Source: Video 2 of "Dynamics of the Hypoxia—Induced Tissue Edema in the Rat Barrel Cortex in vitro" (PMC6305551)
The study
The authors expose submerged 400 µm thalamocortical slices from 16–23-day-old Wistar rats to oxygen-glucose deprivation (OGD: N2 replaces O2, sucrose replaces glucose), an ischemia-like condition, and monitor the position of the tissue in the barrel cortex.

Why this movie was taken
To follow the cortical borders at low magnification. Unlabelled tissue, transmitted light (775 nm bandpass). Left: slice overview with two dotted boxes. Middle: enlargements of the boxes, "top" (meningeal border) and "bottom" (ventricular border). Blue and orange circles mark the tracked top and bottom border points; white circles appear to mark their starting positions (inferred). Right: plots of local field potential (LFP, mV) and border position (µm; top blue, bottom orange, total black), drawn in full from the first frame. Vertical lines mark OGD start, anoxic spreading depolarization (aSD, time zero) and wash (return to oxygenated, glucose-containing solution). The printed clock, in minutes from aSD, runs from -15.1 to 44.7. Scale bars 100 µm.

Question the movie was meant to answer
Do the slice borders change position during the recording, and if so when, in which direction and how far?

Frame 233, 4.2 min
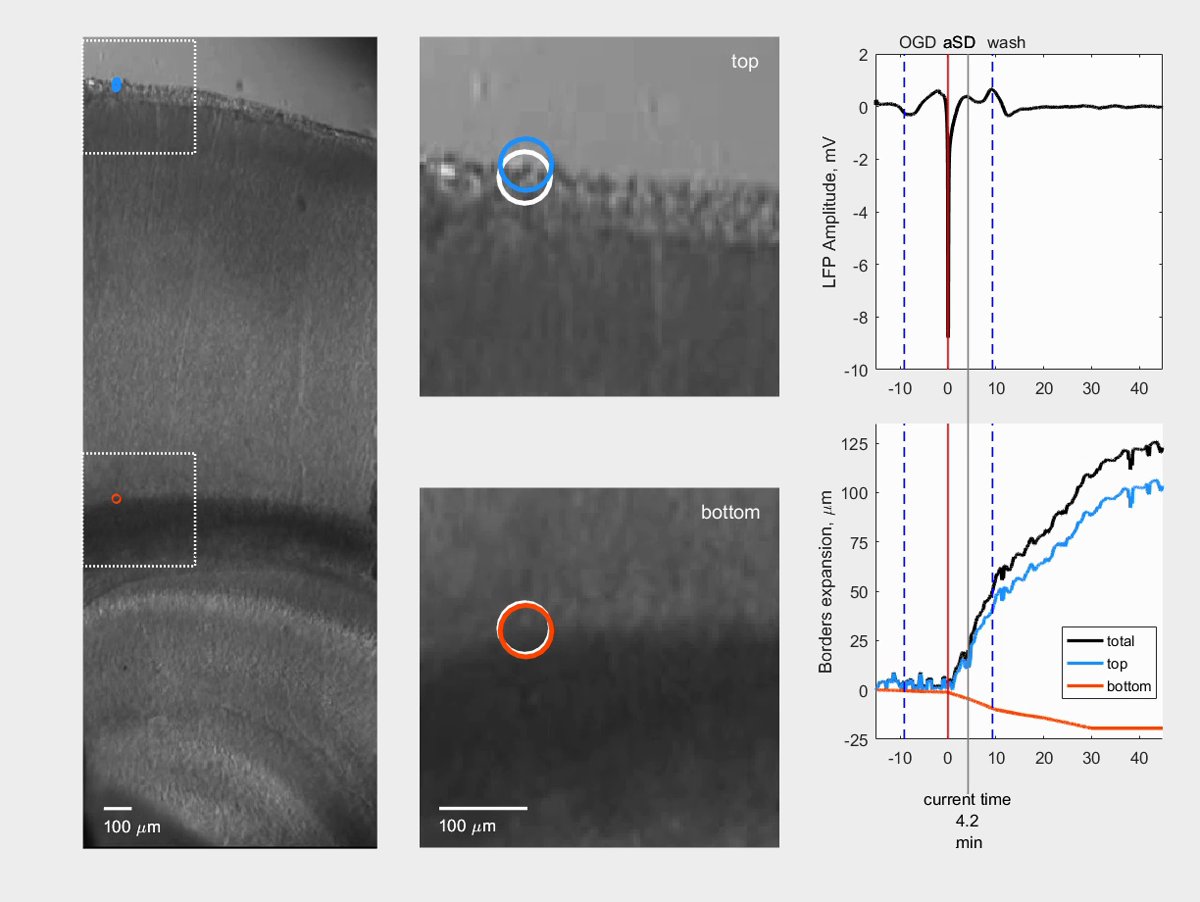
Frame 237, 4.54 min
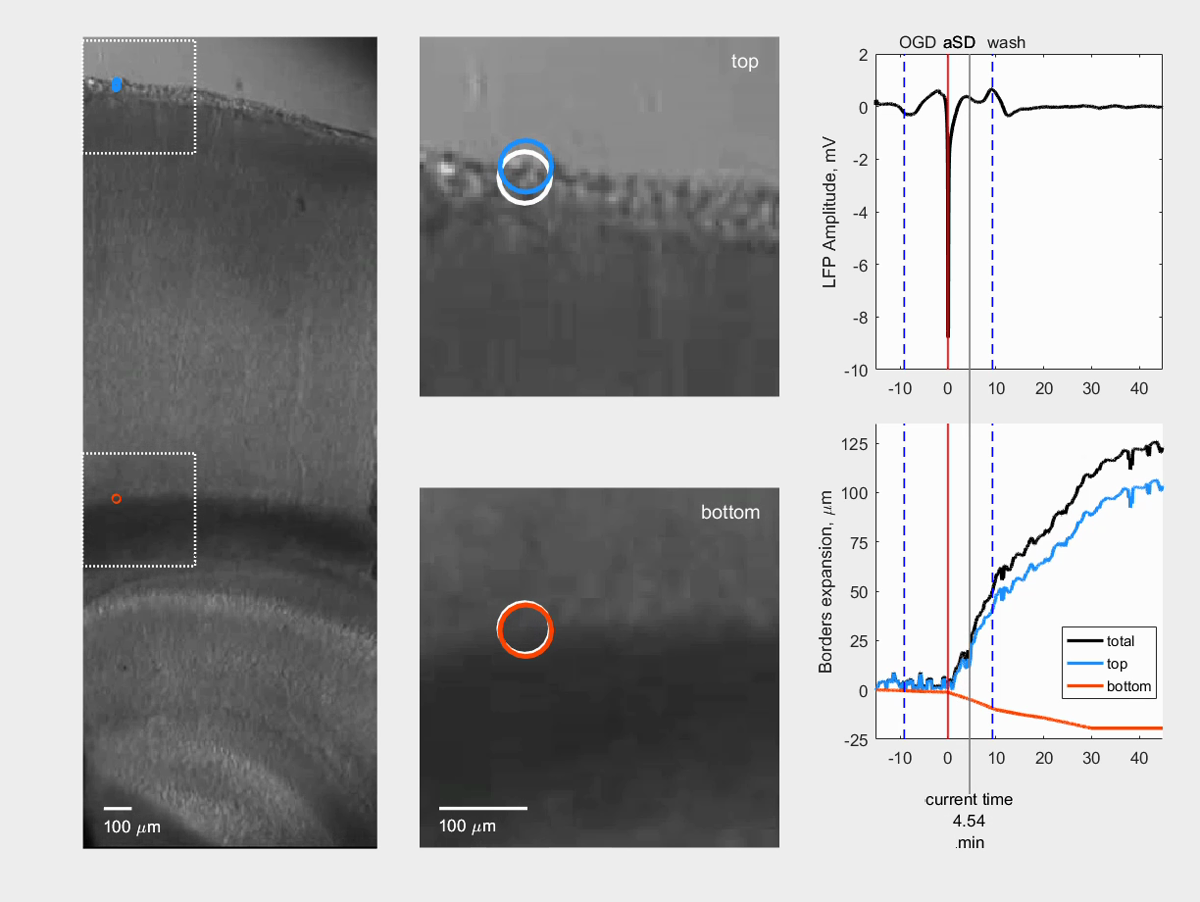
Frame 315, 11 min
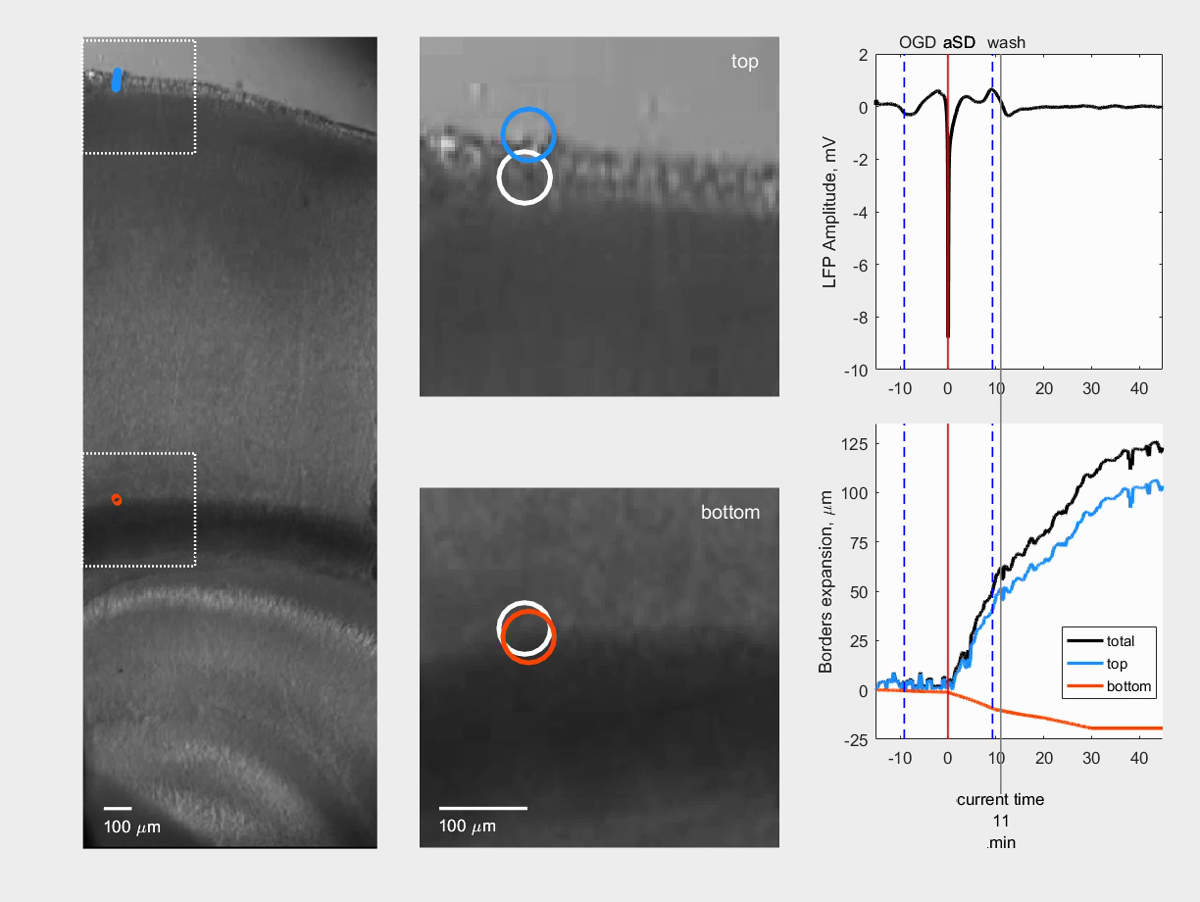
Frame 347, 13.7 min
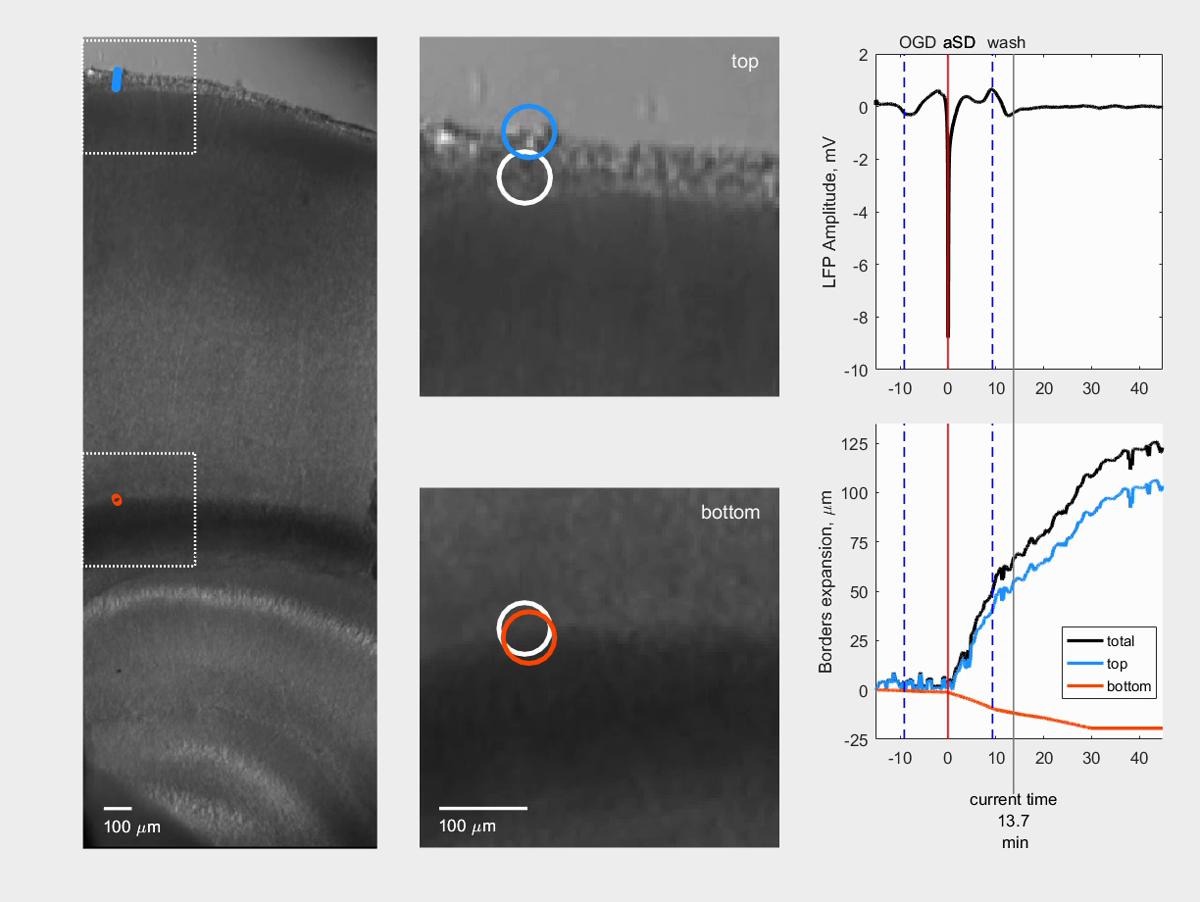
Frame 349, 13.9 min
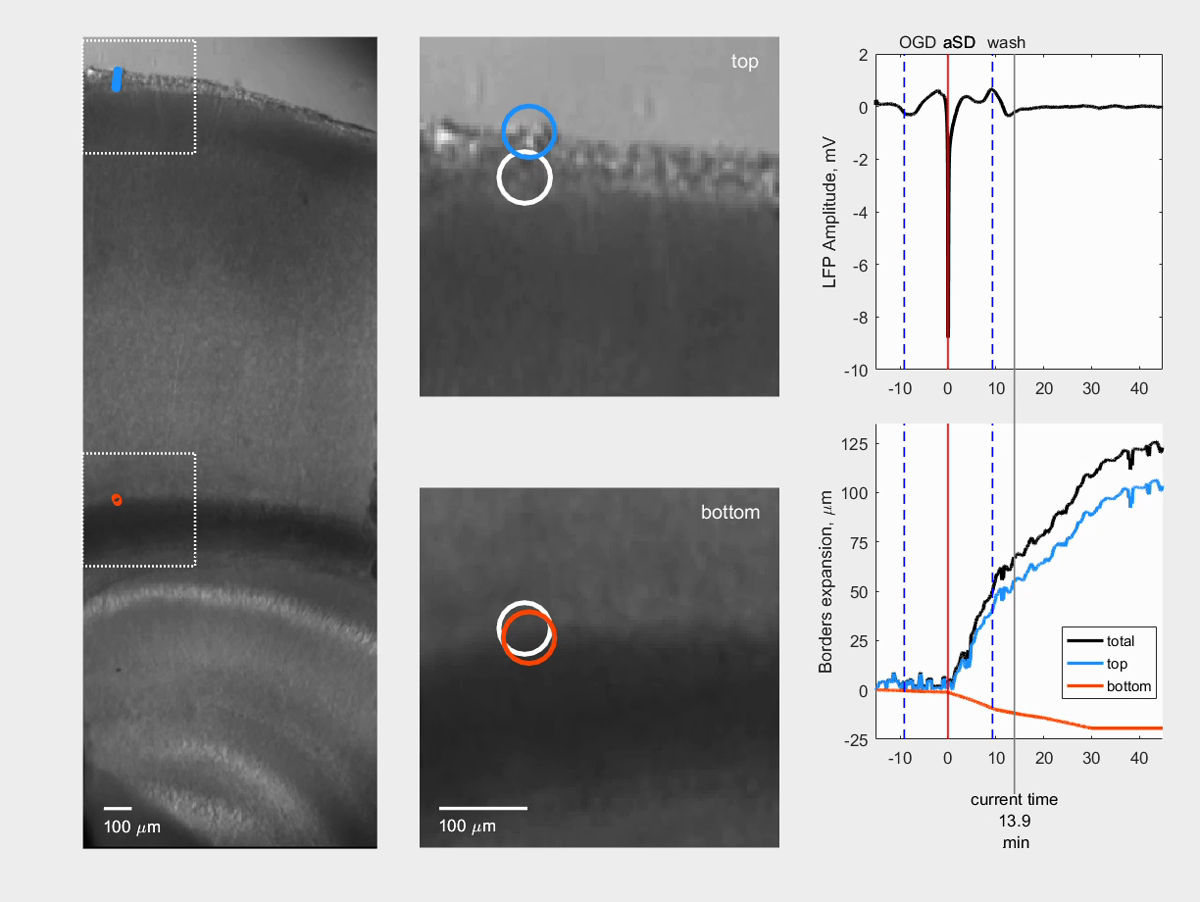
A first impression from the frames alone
Darkening appears first in upper layers, later in middle layers, while the superficial layers recover. After the aSD brightening, upper layers fall below their pre-OGD transparency by 11 min and reach nearly 20% below by 21 min. Middle layers lose their brightening by about 13.7 min and end about 13% dark. The most superficial layers return to within about 6%, and deep cortex stays near or above its old level. The dark zone therefore appears to shift deeper over tens of minutes. It could be dendritic beading with layer-specific onset and reversal, mitochondrial swelling, or uneven thickening. The slow depth order is not explained by the rapid aSD front, which led in the granular layer.

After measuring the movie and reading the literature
Slice darkens after oxygen returns, clears from surface
In one brain slice starved of oxygen and sugar, a faster darkening began at most cortical depths together about a minute after both were returned; the outer layers then cleared from the surface inward, which made the dark band seem to sink, while a middle band stayed dark and the deepest layers stayed near or above their starting brightness.

Energy-starved cortex first turns clear as cells swell, then dark as tissue scatters more light. The first reader saw the darkening appear in upper layers, later in middle layers, while the surface recovered. The pattern is there, in the one slice that can show it. What causes it is untested: no movie omits the wash, marks layers, images dendrites or blocks the pial edge.

Tracking shows the pial side moving outward about 20 pixels and the deep side inward about 8. In the tracked, bath-normalised kymograph, tissue near the pia falls to about 0.8 of its starting brightness near 14 min and returns to 0.98. Middle cortex is still at baseline then, and ends at 0.86. Deep cortex stays brighter in the averaged profile, though 3 of 12 columns dip to 0.96-0.99. The darkest moment comes later with depth from 140 to 420 um in 12 of 12 columns, or 10 of 12 when deep cortex is the reference.

The sinking band is not one advancing wave. Outer tissue starts early, but from 280 um down the fall steepens together at 10.0-11.2 min in 174 of 180 fits, shortly after wash at about 9.3 min; before wash the same fit found 2 of 180. What moves is chiefly recovery, inward at 18-30 um per minute and fading by 420-490 um. Without bath correction the knee is 11.5-11.8 min, and hippocampus shares it, so that component is neither exactly timed nor specific to cortex.

In Video 1 wash came at about 17.1 min and the fall began at 18.2. Thus in both usable movies it follows wash rather than a fixed time after depolarization. This is correlation in two movies, one filmed at fixed focus while tissue rose. Autofocused snapshots in Figures 4A and 5A show no obvious post-wash darkening, with unknown scaling; Video 3 cannot test it.

The paper plots a second transparency fall in Figures 1C and 6B without comment and no late depth profile. The nearest known result is increasing light scatter on return to control saline after OGD (PMC4011844). What I did not find is the inward recovery and the lasting dark middle band.

One inferred reading is that recovery marks layers that regain ion balance: L2/3 neurons resist OGD far better than L4. Better supply at the free pial edge is a real rival. Beading, mitochondrial change and thickness cannot be told apart. More slices, with wash time varied and the pial edge cut or covered, would decide.

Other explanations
1. Free pial edge supplying oxygen, glucose or water sideways: explains early outer darkening and inward recovery. Not excluded (25-30% for the recovery). Against: the slice face is also bathed, and the dark zone's lower border near 840 um stays fixed in tissue coordinates.
2. Focus, refraction or thickness change as the slice rises: fine contrast is lost and surface elevation continues through wash (Figures 3-5). Against: low-NA objective and depth-dependent, reversing sign. 15%; more serious for Video 1 at 40x fixed focus.
3. Bath, lamp or flow change at wash: bath brightness in both panels varies by about 2-3% around 9-15 min with no lasting step, against falls of 10-20%. 5-10%. A change in fluid under the tissue alone cannot be tested.
4. Tissue sliding through fixed bands or shading: order survives tracking in 12 of 12 columns. 5%.
5. Uneven in-plane swelling: strain at 44 min is largest in deep cortex (9.2%, versus 6.0% upper and 6.7% middle), which stays bright. 10% as sole cause.
6. Delay inherited from the aSD front: aSD crosses cortex in under a minute, troughs differ by over 10 min. 5%.
Dendritic beading, mitochondrial swelling and neuronal recovery cannot be separated.

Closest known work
All opened as passages, not whole papers and not their figures.
Nearest: PMC4011844. After OGD, regions darken in transmitted light, and on return to control saline at 10 min show ever increasing scatter with no recovery over 20 min. Same: late scatter increasing during reperfusion. Different: regional description, no cortical depth order, no recovery from the pia.
PMC5736969: same slices; depth profile of the aSD rise, L4 first; later transmittance decrease attributed to probable beading. Different: no late depth order in passages read.
PMC3430631: hippocampal slices, slow secondary reflectance increase after reoxygenation. Different region, mode and insult.
PMC7643106: L2/3 outlasts L4 after OGD by patch recording; no late optical depth map in passages read.
PMC3137632: beading lowers LT; reversible near flowing vessels in vivo.
PMC10034194, PMC8094470: nothing matching in passages.
What is left as new, after ten searches limited to open papers: the inward recovery and the depth-limited lasting dark band, in one slice.

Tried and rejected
Untracked kymograph: exaggerates outer darkening, keeps order. First inset bath measure was invalid because tissue rises into it; higher rows used. Steepest-slope timing mixed the early and later falls near the pia; replaced by trough and knee fits. Knee without bath division moves to 11.5-11.8 min. Knee at 100 um is unreliable. Video 3 brightness fails its positive control, no aSD rise, so its lack of darkening counts neither way. Strain and aSD-front delay rejected as sole causes. The rightmost strip was excluded because of shading.

